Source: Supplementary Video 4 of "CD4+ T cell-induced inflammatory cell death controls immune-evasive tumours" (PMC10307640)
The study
The authors transfer tumour-specific CD4+ or CD8+ T cells into mice bearing HCmel12 melanomas, with cyclophosphamide, an adenoviral vaccine and innate immune stimuli, and compare where the T cells go and how they move in the tumour.

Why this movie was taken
It shows Pmel-1 CD8+ T cells (specific for the melanoma antigen gp100) at the invasive margin of a Jak1-knockout tumour, whose cells do not respond to interferon and lack MHC-I and MHC-II. Companion movies show control tumours and CD4+ T cells. Intravital two-photon microscopy in an anaesthetised mouse, 5 days after transfer. Left: 3D reconstruction, CD8+ T cells (Venus, red) and tumour cells (tagBFP, blue). Right: T cell tracks, showing the last 7.5 min, in stroma (red) or inside the tumour (magenta); the grey semitransparent surface is the tumour outline from tagBFP. Clock in min:s, 00:00 to 28:30, about 90 s per frame (worked out from the clock and 20 frames). Scale bar 100 µm.

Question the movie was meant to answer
How do the CD8+ T cells move in the stroma and inside this tumour, and does their movement differ between the two?

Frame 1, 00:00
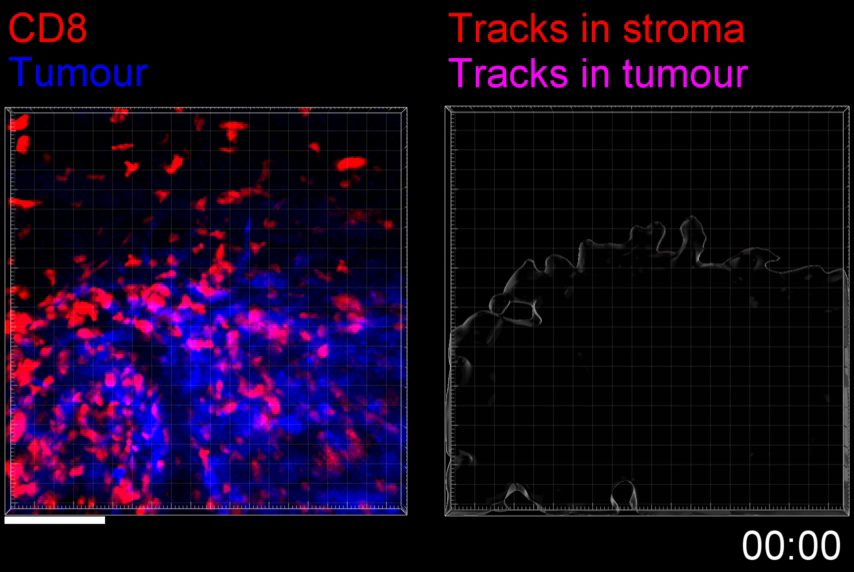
Transferred Pmel-1 CD8+ T cells have already reached this melanoma's invasive margin and entered it: Venus-positive cells are scattered through the stroma, crowd along the tumour edge and lie among the tagBFP-positive tumour cells. Lack of access therefore does not look like the main barrier here, though one frame cannot show when or how they entered.

Effector CD8+ T cells normally leave vessels and crawl by amoeboid movement, guided by chemokines, matrix and cell contacts. When the T cell receptor binds gp100 peptide on MHC-I, calcium signalling and integrin adhesion typically slow or stop the cell, allowing it to deliver perforin and granzymes. These Jak1-knockout tumour cells cannot respond to T cell interferon-γ and display no MHC-I, so direct recognition should fail; host phagocytes could still present gp100 taken up from tumour cells. The test is whether T cells inside the tumour keep migrating as they do in stroma, or slow down for other reasons, such as tight packing or antigen on host cells.

Many stromal T cells are elongated or irregular, suggesting polarised crawling, while many within the tumour look more compact. Shape is only a hint, and overlap in this 3D view does not prove contact. No tracks exist yet, so speed is unknown.

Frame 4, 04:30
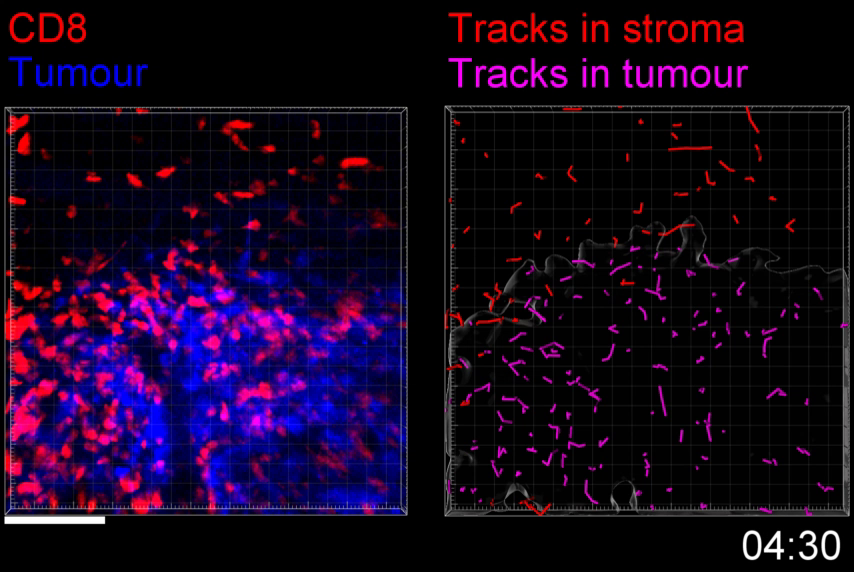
Pmel-1 CD8+ T cells are crawling on both sides of the invasive margin, so entering this tumour has not generally arrested them. Tracks within the tumour are numerous and mostly short, about two-thirds of them spanning under 10 µm so far, and often bent; a few cells travel nearly 30 µm. Their varied directions argue against tissue drift. Stromal movement is mixed: one cell runs straight for about 40 µm, near 10 µm/min, while many make only short steps and some barely move.

Actin-driven amoeboid crawling probably underlies this, with stromal fibres or open spaces permitting straight runs and packed tumour cells forcing turns. Continued movement inside fits tumour cells that offer no MHC-I to the T cell receptor, but short pauses, or longer arrest of some cells on antigen-bearing phagocytes, remain possible.

One correction: elongated shape is a poor guide to crawling, since a bright elongated stromal cell has stayed almost in place. Under five minutes of tracking cannot yet separate the two compartments.

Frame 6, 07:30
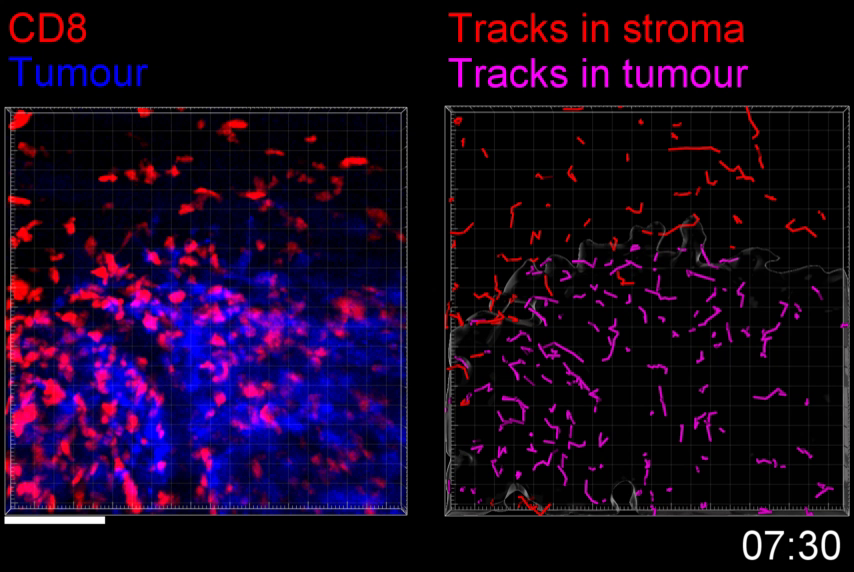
Pmel-1 CD8+ T cells keep searching this tumour rather than settling into a general arrest. Many tracks among the tumour cells have lengthened, some to about 40–50 µm of path, or roughly 6 µm/min if followed throughout. They bend and zigzag, so net displacement is often smaller than path length, as expected if actin-driven cells squeeze through gaps and turn at obstacles. The missing MHC-I would remove one stop signal, but this movie alone cannot show that this is why they keep moving.

Stromal behaviour remains mixed: several cells extend bent or fairly straight paths, while the bright elongated cell stays nearly in place. The earlier straight runner adds only a few micrometres, so its near 10 µm/min was a burst, not a sustained stromal speed.

A small T cell cluster inside the tumour persists in one place. Its cells might be held by an antigen-bearing host phagocyte, or merely confined or overlapping in depth. So far, the two compartments' motility overlaps.

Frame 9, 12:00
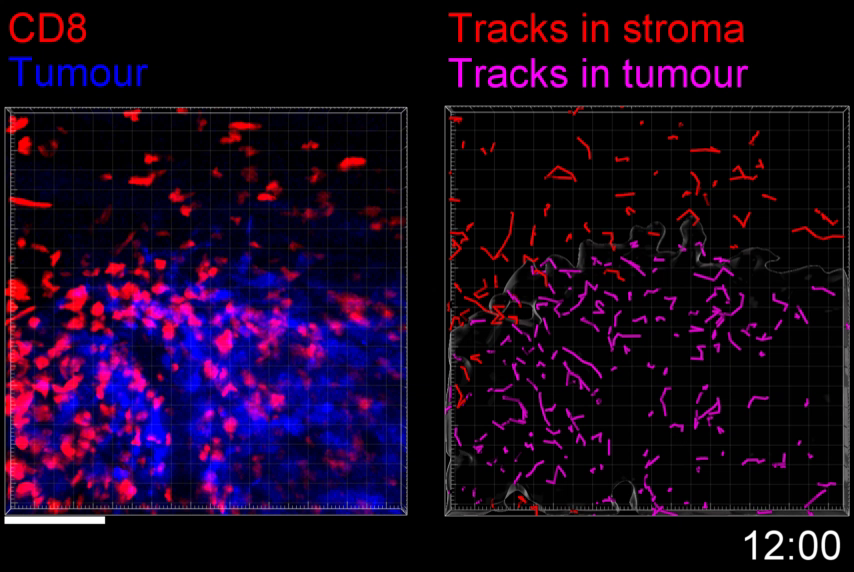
Pmel-1 CD8+ T cells are holding a steady searching motility. Cells followed since the early frames now carry a full 7.5 min of track and drop older steps, yet tracks in the tumour are about as long as before, so the T cells show no progressive slowing. One tumour T cell covers about 50 µm almost straight, near 7 µm/min, alongside a tagBFP-poor cleft. This qualifies my earlier idea that packed tumour cells force turns: clefts, perhaps strands of matrix or vessels, may offer easier routes.

In the stroma, one T cell travels about 50 µm toward the margin, between 6 and 7 µm/min, without reaching it. Another covers about 55 µm, near 7 µm/min, roughly parallel to the edge, until it meets the limit of the imaged volume. The early straight runner's trail has shortened, and the bright elongated cell remains nearly parked, so stromal behaviour is still mixed.

Tracks crowded at one spot deep in the tumour cross each other, suggesting local milling more than firm arrest. Attraction to host phagocytes could explain this, but none are labelled.

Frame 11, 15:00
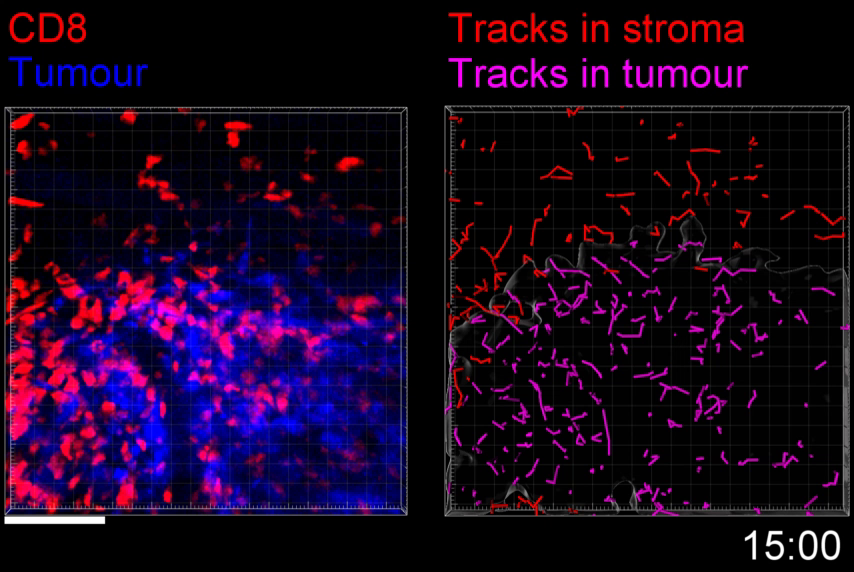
Pmel-1 CD8+ T cells continue the same searching motility at the halfway point, with neither compartment slowing overall. A second tumour T cell, first tracked about 4.5 min ago, has already run about 45 µm almost straight toward the margin, near 10 µm/min, beside the tagBFP-poor cleft. That is as fast as the early stromal burst, and it supports the idea that clefts act as easier routes, probably because actin-driven cells can slide along an edge instead of squeezing between tumour cells. Most neighbours still make short, bent tracks, and the deep cluster is still milling in place.

Fast movement in the stroma is intermittent too. The cell heading for the margin paused and then took another step toward it, without crossing. Two others have passed along almost the same stretch in opposite directions, and some cells make sharp turns near the edge, so stromal T cells also change course without packed tumour cells in the way. The bright elongated cell remains parked.

Local structure and each cell's own run-and-pause cycle therefore probably shape these paths. The overlap fits an absence of general antigen-driven arrest inside this MHC-I-lacking tumour, but only the control tumour can test that.

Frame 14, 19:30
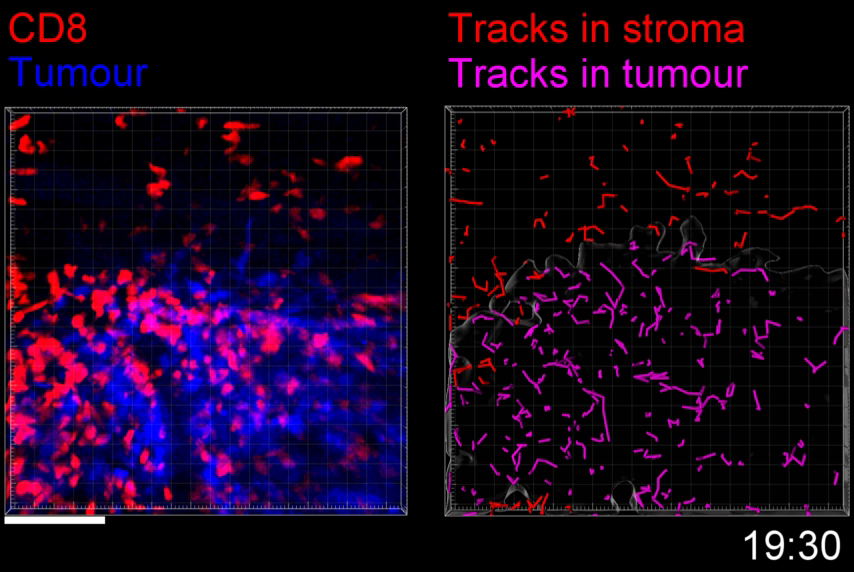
Pmel-1 CD8+ T cells inside the tumour keep searching, while stromal T cells now look somewhat less active overall: most stromal tracks are short, and the Venus signal in the stroma changes less from frame to frame than before. Pausing cells, or cells leaving the tracked depth, could both explain this, so it is not yet a lasting slowdown.

The stromal T cell that had been heading for the margin has reached the tumour outline and turned along it instead of entering. Farther along the stroma beside the margin, two T cells move one behind the other. Their trails touch and look like one long run, but the leading cell has made only about 40 µm and the one behind creeps. Matrix fibres or a vessel lying parallel to the edge could guide such cells, though neither is labelled.

Inside, the T cell beside the cleft ran on toward the margin, turned sideways and then stopped extending its track, so a cleft may guide a cell without confining it. The deep cluster remains crowded with crossing tracks. One T cell has run about 30 µm into it, so cells come and go there, which argues against firm capture by antigen-bearing phagocytes. Transient contacts remain possible. Movement inside the tumour is thus at least comparable to that in the stroma.

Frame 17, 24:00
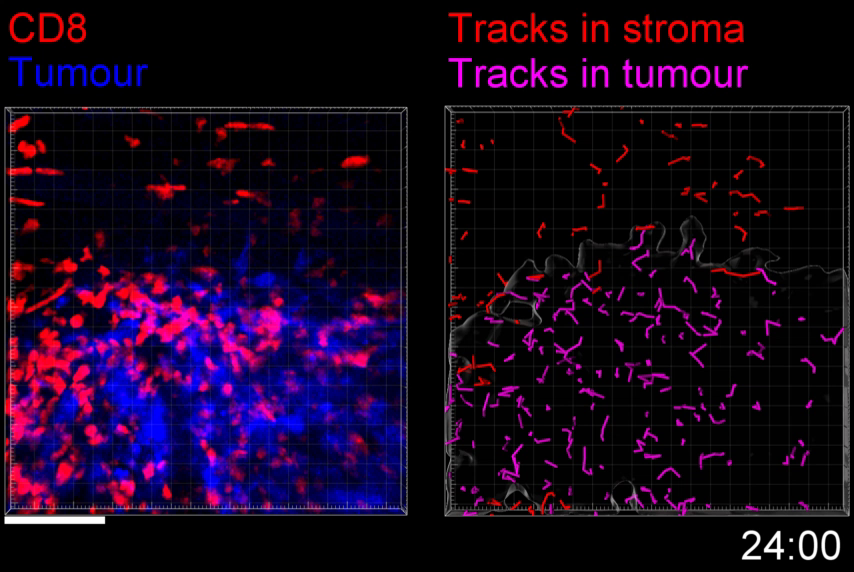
Pmel-1 CD8+ T cells in the stroma are sliding along what look like shared guides. Near the outer stroma, several thin, stretched T cells lie roughly parallel to one another. One moves its front about 25 µm in 4.5 min (near 6 µm/min) with a second behind it in single file; a neighbouring one alternately stretches forward and draws back. A long T cell, or file of cells, at the tumour edge also pushes its front forward by about 30 µm. Aligned collagen or vessel walls probably guide them, but neither is labelled. So the short stromal tracks I described at 19:30 did not mark a general stop, and thin elongation can accompany real migration, although the bright elongated cell stays parked.

Tumour tracks are still mostly short and bent, more than half spanning under 10 µm and the longest under about 40 µm. The straight path beside the cleft has faded without extending, and the two stromal cells beside the margin add little. Deep in the tumour, the crowded patch has now thinned to shorter, separate tracks. Because the longest trails have gone while many tumour cells still take short steps, pausing or lost tracks explain this better than a new antigen-driven arrest.

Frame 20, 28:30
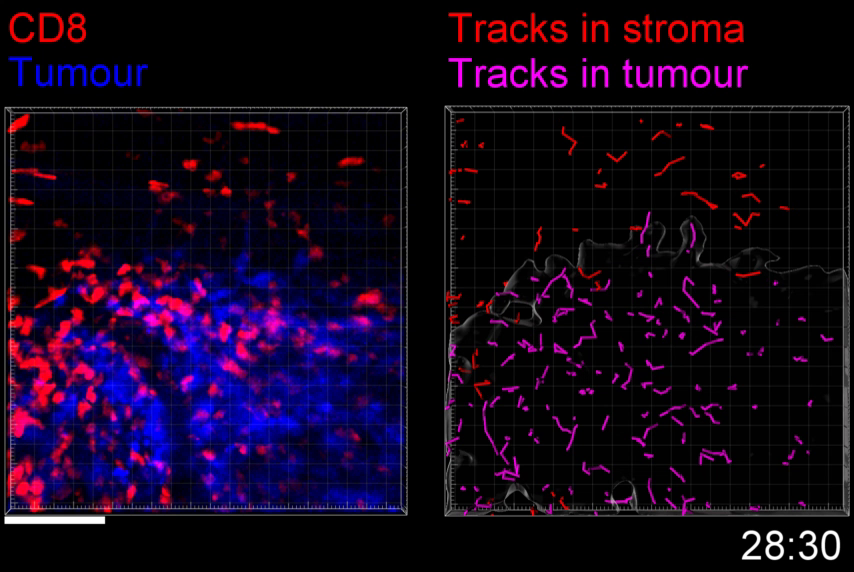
Pmel-1 CD8+ T cells are still migrating inside the tumour at the end of the movie. One T cell inside the tumour, near the T cell-dense flank, has built a gently curved track of about 55 µm, near 7 µm/min, similar to the longer stromal runs. The loss of long tumour trails at 24:00 was therefore temporary: individual cells switch between runs and pauses. Most tumour neighbours still make short, bent tracks. Two T cells move outward through neighbouring tumour fingers, and one trail now passes about 10 µm beyond the outline; this looks like an exit, although the projection cannot prove it.

In the stroma, a few T cells have trails of about 35–40 µm. In the single file, the leading cell fades, perhaps by leaving the imaged depth, while its follower has moved its front forward by about 20 µm. The neighbouring stretched cell has drawn back, the long cell at the tumour edge has stopped and shortened, and the bright elongated cell remains parked.

Fewer stromal tracks are drawn than at the halfway point and Venus is dimmer, so some cells have probably been lost to tracking; the remaining signal still rearranges between frames as much as before. Over 28.5 min, motility overlaps between compartments, with no tumour-wide arrest. That fits tumour cells without MHC-I giving the T cell receptor no stop signal.

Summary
Pmel-1 CD8+ T cells had already entered the tumour at 00:00, crowding the margin and lying among tagBFP-positive tumour cells. They then kept searching on both sides. T cells probably crawl by actin-driven amoeboid movement; elsewhere, antigen on MHC-I slows or stops them for killing. These tumour cells lack MHC-I and so cannot present gp100 to them.

By 07:30 most tumour T cells made short, bent tracks, some reaching 40–50 µm of path. Two later ran almost straight beside a tagBFP-poor cleft, one near 7 µm/min (12:00) and one near 10 µm/min (15:00); another covered about 55 µm by 28:30. Stromal T cells were equally mixed: one travelled about 50 µm toward the margin by 12:00, then reached the outline and turned along it by 19:30; stretched cells advanced in single file from about 19:30; and one bright elongated cell stayed parked throughout. Runs and pauses alternated in both compartments, with no progressive tumour-wide arrest. At the end one tumour T cell's trail passed slightly beyond the outline, a possible exit. Killing was not measured.

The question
Largely answered for this field. CD8+ T cells move intermittently in both compartments, mixing short, turning steps with occasional runs of about 6–10 µm/min. About one track in five spans more than 20 µm in the middle of the movie, both in stroma and in tumour, and the Venus signal is rearranged equally between frames in the two compartments. In the companion control-tumour movie the same comparison separates them: only about 3% of tumour tracks span 20 µm against about 11% in stroma, and the tumour T cells change position much less over a similar interval. So CD8+ T cells seem to arrest inside the control tumour but not here, which fits missing MHC-I removing a stop signal. One field per tumour, projected tracks and a fixed outline limit this, so a modest difference in mean 3D speed could be missed, and other effects of losing Jak1 are not excluded. In slices of human carcinomas, too, resident CD8+ T cells crossed the stroma–tumour boundary without marked speed change [PMC4600956].

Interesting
1. T cells ran beside a tagBFP-poor cleft at 12:00 and 15:00, one of them as fast as any stromal cell followed here. Clefts containing matrix or vessels may be easier routes through packed tumour. Confidence is low to moderate, with only two cells. Image collagen by second harmonic generation alongside labelled vessels, and compare track direction with the cleft axis.

2. One bright, elongated stromal T cell stayed within about 5 µm of one place for 28.5 min while others moved, and no track is drawn on it. It could be adhering to a vessel or to an antigen-bearing phagocyte, or be unhealthy. The arrest is clear; the cause is unknown. Label vessels and CD11c+ cells, add a calcium reporter, and test whether blocking host MHC-I releases such cells.

3. T cells stay dense at one flank and along the margin, filling roughly a quarter to a third of the projected area there against under 6% in the opposite deep tumour, despite continued movement. Local chemokines, entry sites or retention could maintain this; weaker signal at depth could mimic it. Confidence is moderate for the pattern and low for the cause. Check cleared whole tumours, stain CXCL9/10, and block CXCR3.

